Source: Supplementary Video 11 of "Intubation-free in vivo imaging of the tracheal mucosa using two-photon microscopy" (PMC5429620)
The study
The authors image the surgically exposed trachea of living, anaesthetised, spontaneously breathing mice by two-photon microscopy, and compare two ways of holding it still: a cannula inside the trachea (intubated) or an adjustable external support (intubation-free).

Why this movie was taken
It is the intubated half of a comparison of particle transport on the airway surface. Fluorescent 0.5 µm beads (yellow) were instilled through the throat into a UBC-TdTomato mouse, whose cells are broadly red, with the tracheal epithelium especially bright. The trachea was then prepared and immobilised with an intubation cannula. Evans blue (cyan) was injected into a tail vein just before imaging to label blood vessels. The large panel is the XY view; the strips at the right and below are side views (YZ and XZ) through the depth of the tissue. 124 frames, about 40 s apart; the printed clock (hh:mm:ss) runs from 00:00:00 to 01:22:00. Scale bar 100 µm.

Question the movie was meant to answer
In the intubated trachea, how do the beads and the injected dye behave over time?

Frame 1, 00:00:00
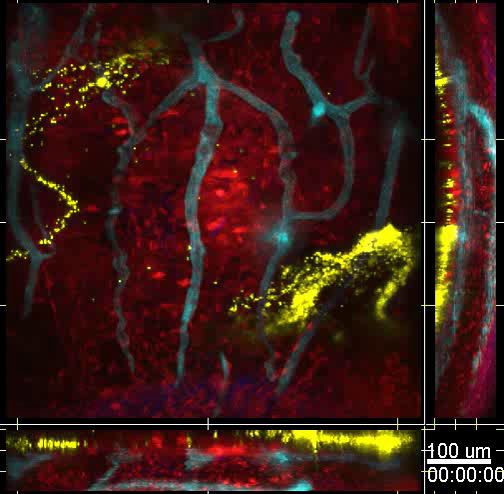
The inner lining of a living mouse trachea is a pseudostratified epithelium of ciliated and secretory cells, with a vessel network in the lamina propria beneath it. In a healthy airway, beating cilia carry mucus and trapped particles toward the larynx, while the endothelium holds most albumin in the blood. The beads therefore probe clearance. Evans blue, which binds plasma albumin, probes vascular integrity. The question is how both fare with a cannula inside the airway, which could injure cilia, disturb mucus or provoke leakage.

At the start, the layers are distinct: in the side views the beads form a sheet along the luminal face, tdTomato-bright epithelial cells lie next to it, and vessels run deeper. The beads are not evenly scattered but gathered into a winding strand, looser streaks and one dense mass, probably held together by mucus. A single frame cannot show whether this material is moving.

Evans blue already fills the branching vessels, so they are perfused, and most have clear edges against dye-poor tissue. Two spots on the vessels are brighter, and one has a diffuse halo, possibly an early focal leak; dye-laden cells or a vessel turning in depth could also explain them. The plasma barrier thus looks largely intact so far.

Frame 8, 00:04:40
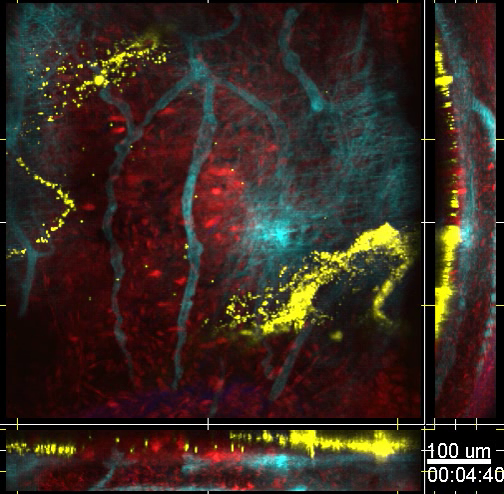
The endothelial barrier is failing in patches, and plasma is leaking into the lamina propria. The halo noted earlier is now confirmed as a focal leak: Evans blue pours out of that vessel spot within the first two minutes, then slows. Separate leaks appear around the vessel loops on the same side and, across the field, beside the upper bead streak; the loop-side leak merges with the first. The loops fade into their surroundings, partly because the whole mucosa is sinking by several micrometres, while the central vessels stay sharply outlined. Leakage is therefore local rather than general.

The escaped dye has a fibrous texture and lies beneath the epithelium in the side views, so it is probably staining collagen or elastic fibres as albumin percolates through the matrix. Gaps between venular endothelial cells, opened by pressure or inflammation, are a likely cause. Surgery could contribute, but in the study's intubation-free movie Evans blue stays inside the vessels.

The beads keep essentially the same arrangement, single beads included. Working cilia in mouse trachea move beads about 3 mm per minute (PMC6170422), so clearance here appears stalled, though the frames cannot separate stopped cilia from trapped mucus.

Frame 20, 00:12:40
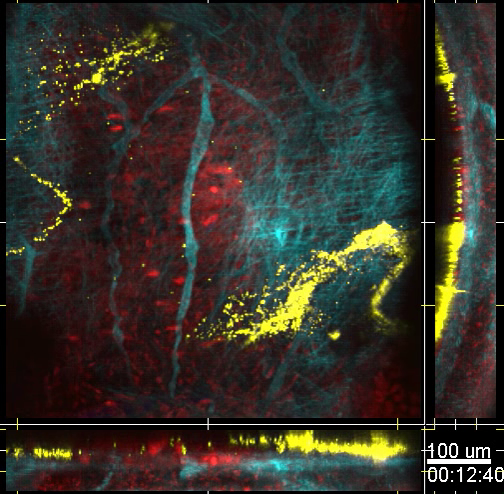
Plasma leakage is becoming widespread: the separate leaks are merging into a stained matrix as albumin-bound Evans blue moves through the lamina propria. The leak around the vessel loops levels off first, while the matrix beneath the large bead mass, already filling by 00:04, nearly doubles its stain. By 00:12 stained fibres reach between the central vessels. The original leak spot passes its peak near 00:07 and begins to dim into this mesh, leaving a compact bright core, perhaps the leak site or dye-laden cells. The early patch beside the upper bead streak fades as well.

The left and loop-side vessels fade while the central one stays distinct, so its wall probably still holds dye better. The mucosa keeps sinking, by another 7 µm or so, which carries deep vessels out of the imaged layer; fading alone therefore does not show lost flow.

The bead strands and isolated beads keep their pattern for another eight minutes, strengthening the case for stalled clearance. Extra beads at the mass's edge probably came into view from above as the surface sank, rather than being transported.

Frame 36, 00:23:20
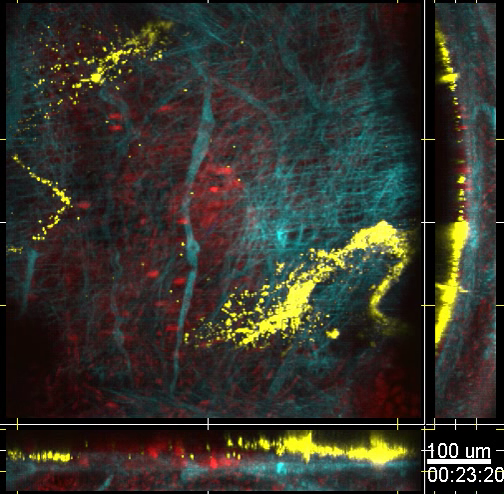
Albumin-bound Evans blue is evening out between plasma and lamina propria, so the vessels are losing contrast against their surroundings. Stained fibres now cross most of the central tissue, which was still fairly dye-poor at 00:12, while the matrix beside the bead mass brightens little further and the original leak's core dims. This fits spread through the matrix plus slower net leakage as the plasma-to-tissue gradient shrinks. The left arching branch brightens briefly near 00:15 and then becomes hard to trace from about 00:18, as does the left vessel; the right arch stays traceable. The central vessel remains visible but loses contrast, most in its middle stretch. The mucosa sinks a further 3 µm, which favours shallow fibres over vessels, so neither constriction nor lost flow can be inferred.

The dye still lies beneath the epithelium, with none evident among the beads, suggesting that the epithelial barrier largely holds even though the endothelial one leaks.

The bead strands keep their bends and, within a few micrometres, their positions relative to bright epithelial cells; the few extra beads around the large mass show no coherent direction. Net clearance remains stalled.

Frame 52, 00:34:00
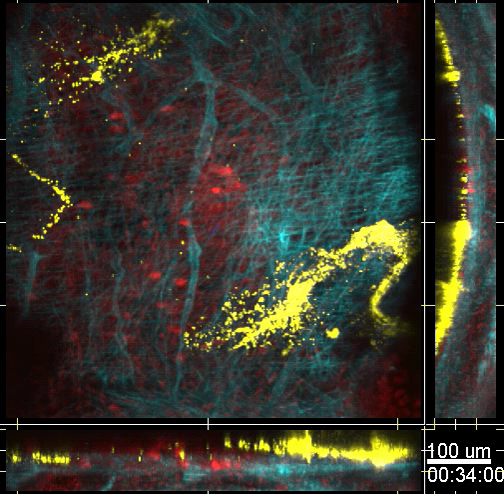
The dye exchange is settling into a slow phase around the bead mass, where the matrix gains almost no stain over these ten minutes, but albumin-bound Evans blue keeps seeping into the matrix around the lower ends of the vessels. The bright core persists without a new halo. The central vessel keeps losing contrast, with stained fibres crossing its faded middle and upper stretches. The mucosa sinks only another 2 to 3 µm, so most of this probably reflects continued equilibration, with some dye leaving the plasma for other organs; its deeply placed middle stretch may also be slipping below the imaged layer.

Both arching branches join that vessel near its top, the right one clear and the left one faint. They still contain dye, so they have not emptied, although retained dye does not prove that blood is flowing.

The bead strands hold their bends and the isolated beads their pattern, while the underlying cells and vessels begin to slide beneath them by roughly 5 to 15 µm. That is tissue deformation or very slow creep, thousands of times slower than ciliary transport. Net clearance remains stalled after 34 minutes; whether the cilia still beat cannot be seen.

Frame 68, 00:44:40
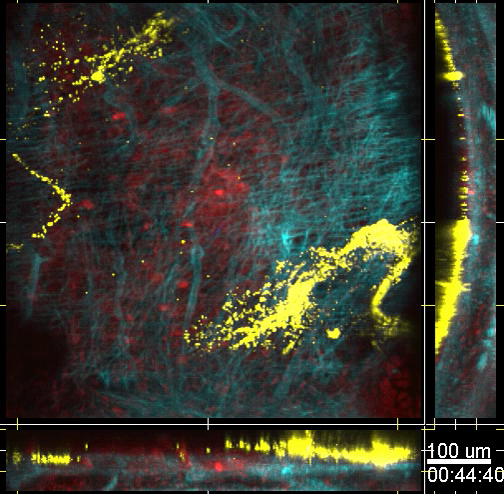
The lamina propria is holding its leaked plasma. Stain around the bead mass rises only slightly over these ten minutes, so any further leakage is roughly matched by drainage, or both are slow; the matrix around the lower vessel ends gains a little more. Mouse tracheal mucosa has lymphatics that can remove albumin, but dye bound to matrix fibres would wash out slowly. The bright core stays compact without a new halo, which fits bound or cell-held dye better than a vigorous leak.

The central vessel's middle and lower stretches keep fading, and its cross-section blends into the stained matrix in the side view. The bead surface sinks by only about a micrometre, so falling plasma dye and rising matrix stain explain this better than a general shift in depth. The left arching branch behaves differently: it brightens near 00:38 for about a minute and dims again while its neighbours do not change, probably because its blood content or flow varied. Several tdTomato-bright cells dim while others do not, which suggests small local movements.

The bead mass and bent strand keep their form, so net clearance remains stalled, and no dye is evident among the beads.

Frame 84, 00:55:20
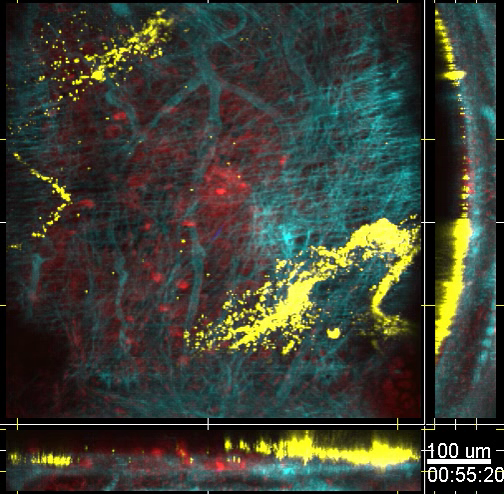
The mucosa is close to a steady state: leaked plasma stays in the lamina propria, and stain around the bead mass creeps up by less than a tenth, mainly in the bright core and in fibres beyond the vessel loops. The central vessels can still be followed, with little further loss of contrast, so plasma and matrix have not fully evened out.

The left arching branch flares at 00:47, brighter than the other branches and together with the curved vessel near the upper bead streak, then dims within one frame; a weaker flare follows at 00:50. The bead surface, the right arch and the central vessel do not change at those moments, so tissue movement is an unlikely cause. Varying flow or plasma content in that branch would fit, since plasma poor in red cells looks brighter, but the frame interval is too slow to show flow. No halo forms around it.

The bead mass and bent strand keep their shapes, and the isolated beads show no shared transport. They have slid some 10 to 20 µm relative to the cells beneath since about 00:23, far too slowly for ciliary clearance. Net clearance remains stalled, although ciliary beating itself cannot be seen.

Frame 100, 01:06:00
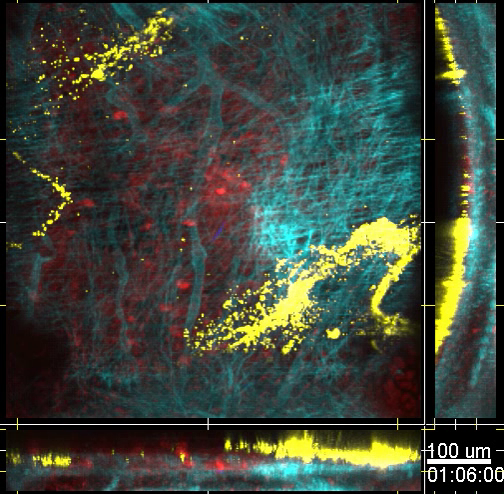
Albumin-bound Evans blue is accumulating again in the lamina propria beside the bead mass. The compact core starts to broaden soon after 00:55 and is already a bright fibrous patch by 01:00; it has gained about a third by 01:06, while the surrounding matrix gains stain more gradually. The stained layer beneath the epithelium brightens in both side views. The bead surface keeps its depth and the lamina propria farther away barely changes, so this is a local change rather than tissue movement. Renewed leakage from nearby venules would fit, as would slow binding of dye to matrix fibres or drainage falling behind.

The left arching branch is again hard to separate from the stained fibres around it, and a few tdTomato-bright cells drop out. The lower central vessel keeps its dye and clear edges without a halo, so leakage remains patchy.

The bead mass and bent strand hold their shapes, so net clearance remains stalled after 66 minutes. Most of the added dye stays beneath the epithelium, but a faint haze has built up on the luminal side just beside the upper bead streak. It could be a trace of dye crossing the epithelium or blur from the stained layer, so a small epithelial leak cannot be excluded.

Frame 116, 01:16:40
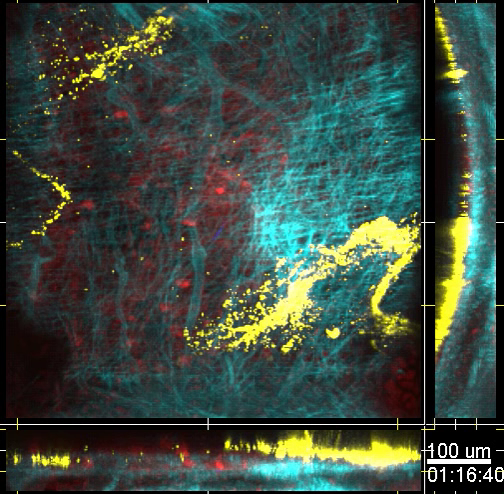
The lamina propria beside the bead mass takes up more albumin-bound Evans blue and then stops gaining. The bright fibrous patch strengthens through about 01:12 and levels off, while stain spreads into the matrix beneath the bead mass; the surrounding matrix peaks near 01:10 and eases back slightly. The stained layer beneath the beads follows the same course in the side views. A second phase of leakage from nearby venules that has come into balance with drainage is a likely cause, though dye saturating collagen or elastic fibres could look the same. No vessel opening can be seen feeding the patch.

The central vessel and its right arching branch keep nearly constant contrast, and the bead surface keeps its depth. These vessels therefore still contain dye without a new halo while the patch beside them fills, which again points to a local leak. A few tdTomato-bright cells dim gradually.

The bead mass, bent strand and isolated beads hold their places, so net clearance remains stalled. The faint dye haze on the luminal side beside the upper bead streak persists without growing much, so most of the dye stays beneath the epithelium.

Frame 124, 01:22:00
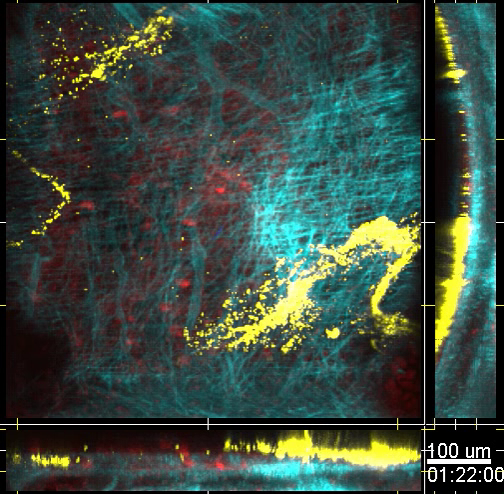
The lamina propria ends the recording still loaded with leaked albumin-bound Evans blue, and accumulation beside the bead mass has stopped: the bright fibrous patch holds level, consistent with leakage matched by drainage or with saturated matrix binding. Only the matrix around the lower vessel ends still gains a little. The central vessel and its branches keep the contrast they had, so they still contain dye, although flow cannot be judged.

The bead mass and bent strand remain in place, and single beads seen at the start are still there, so net clearance stays stalled over 82 minutes. At the 3 mm per minute measured in mouse trachea (PMC6170422), working cilia could carry beads across this field in about 12 seconds. Stopped cilia, or mucus too dry, stuck or thick to move, remain possible; that study also found that too many beads can stall transport. No dye is evident in the bead mass itself, and the haze beside the upper streak stays faint.

In the study's intubation-free movie, bead streams cross the field and the dye stays in the vessels, which points to the cannula as a cause of both faults, though not to how it acts.

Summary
The tracheal lining has two barriers and a conveyor: endothelium retains plasma albumin, epithelium seals the lumen, and beating cilia carry mucus toward the larynx. At 00:00 Evans blue filled sharply outlined vessels, with one faint halo, while beads lay on the lumen in strands, a dense mass and scattered singles. Albumin-bound dye leaked at several sites, fastest in the first two minutes. By 00:12 the leaks were merging across the lamina propria, staining fibres that are probably collagen or elastin, and by 00:23 most of the central tissue was stained. The mucosa sank by nearly 20 µm, mostly in the first 20 minutes, so early vessel fading is partly movement; fading from about 00:34 to 00:45, at nearly steady depth, fits dye evening out between plasma and matrix. From 00:34 to 00:55 stain beside the bead mass was nearly steady, while it kept rising slowly around the lower vessel ends. It then rose again beside the mass from just after 00:55, and levelled off by about 01:12. The beads kept their arrangement for 82 minutes.

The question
In this intubated trachea, the beads show no net transport and the dye leaves the vessels. The movie answers this clearly as description, but only partly as mechanism. The bent strand, large mass and single beads are recognisable from 00:00 to 01:22. They move with the tissue at first and later slide 10 to 20 µm relative to the cells beneath, thousands of times slower than the 3 mm per minute of normal mouse trachea (PMC6170422). Dye is mainly intravascular at 00:00, stains the matrix by 00:12, and is strongest there after 01:06, beneath the epithelium in the side views. At 40 s per frame, ciliary beating cannot be seen and fast-moving beads could be missed. The intubation-free movie, with bead streams crossing the field and dye kept in the vessels for over an hour, points to the cannula; with one animal per movie, differences in bead load, drying or handling remain possible.

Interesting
1. Isolated beads stay put too. Several single beads near the central vessel persist from 00:00 to 01:22. A few beads also stick to the epithelium in the intubation-free movie, and immotile beads occur in mice with normal transport (PMC6170422), so the stalled strands and mass are the stronger sign of failed clearance. Confidence is high for immobility, low for cause. Test: high-speed imaging of cilia, then adding saline and fresh beads.

2. Leakage is patchy and resumes late. The matrix beside the bead mass leaks early, holds level, then brightens again after 00:55 with no change in tissue depth, while the lower central vessel shows no halo. Local venular injury, inflammation or failing drainage could explain this. In the study's other intubated movie, leaked dextran spreads as a diffuse haze without fibres, so the fibrous pattern here probably reflects Evans blue binding to matrix. Confidence is high for patchiness and for renewed accumulation, low for its cause. Test: a second tracer injected at 01:00, with endothelial-junction, neutrophil and lymphatic labels.

3. One vessel branch flares. The left arching branch brightens for about a minute or less near 00:15, 00:38 and 00:47 while its neighbours stay constant, so its flow or plasma content may vary. Confidence is high for the flares, low for cause. Test: line scans of red-cell flow.

4. Most dye stops at the epithelium. None is evident in the bead mass, but a faint luminal haze grows beside the upper bead streak from about 00:45, so a small leak or optical blur is possible. Confidence is moderate. Test: assay airway lavage for Evans blue and albumin, and stain tight junctions.

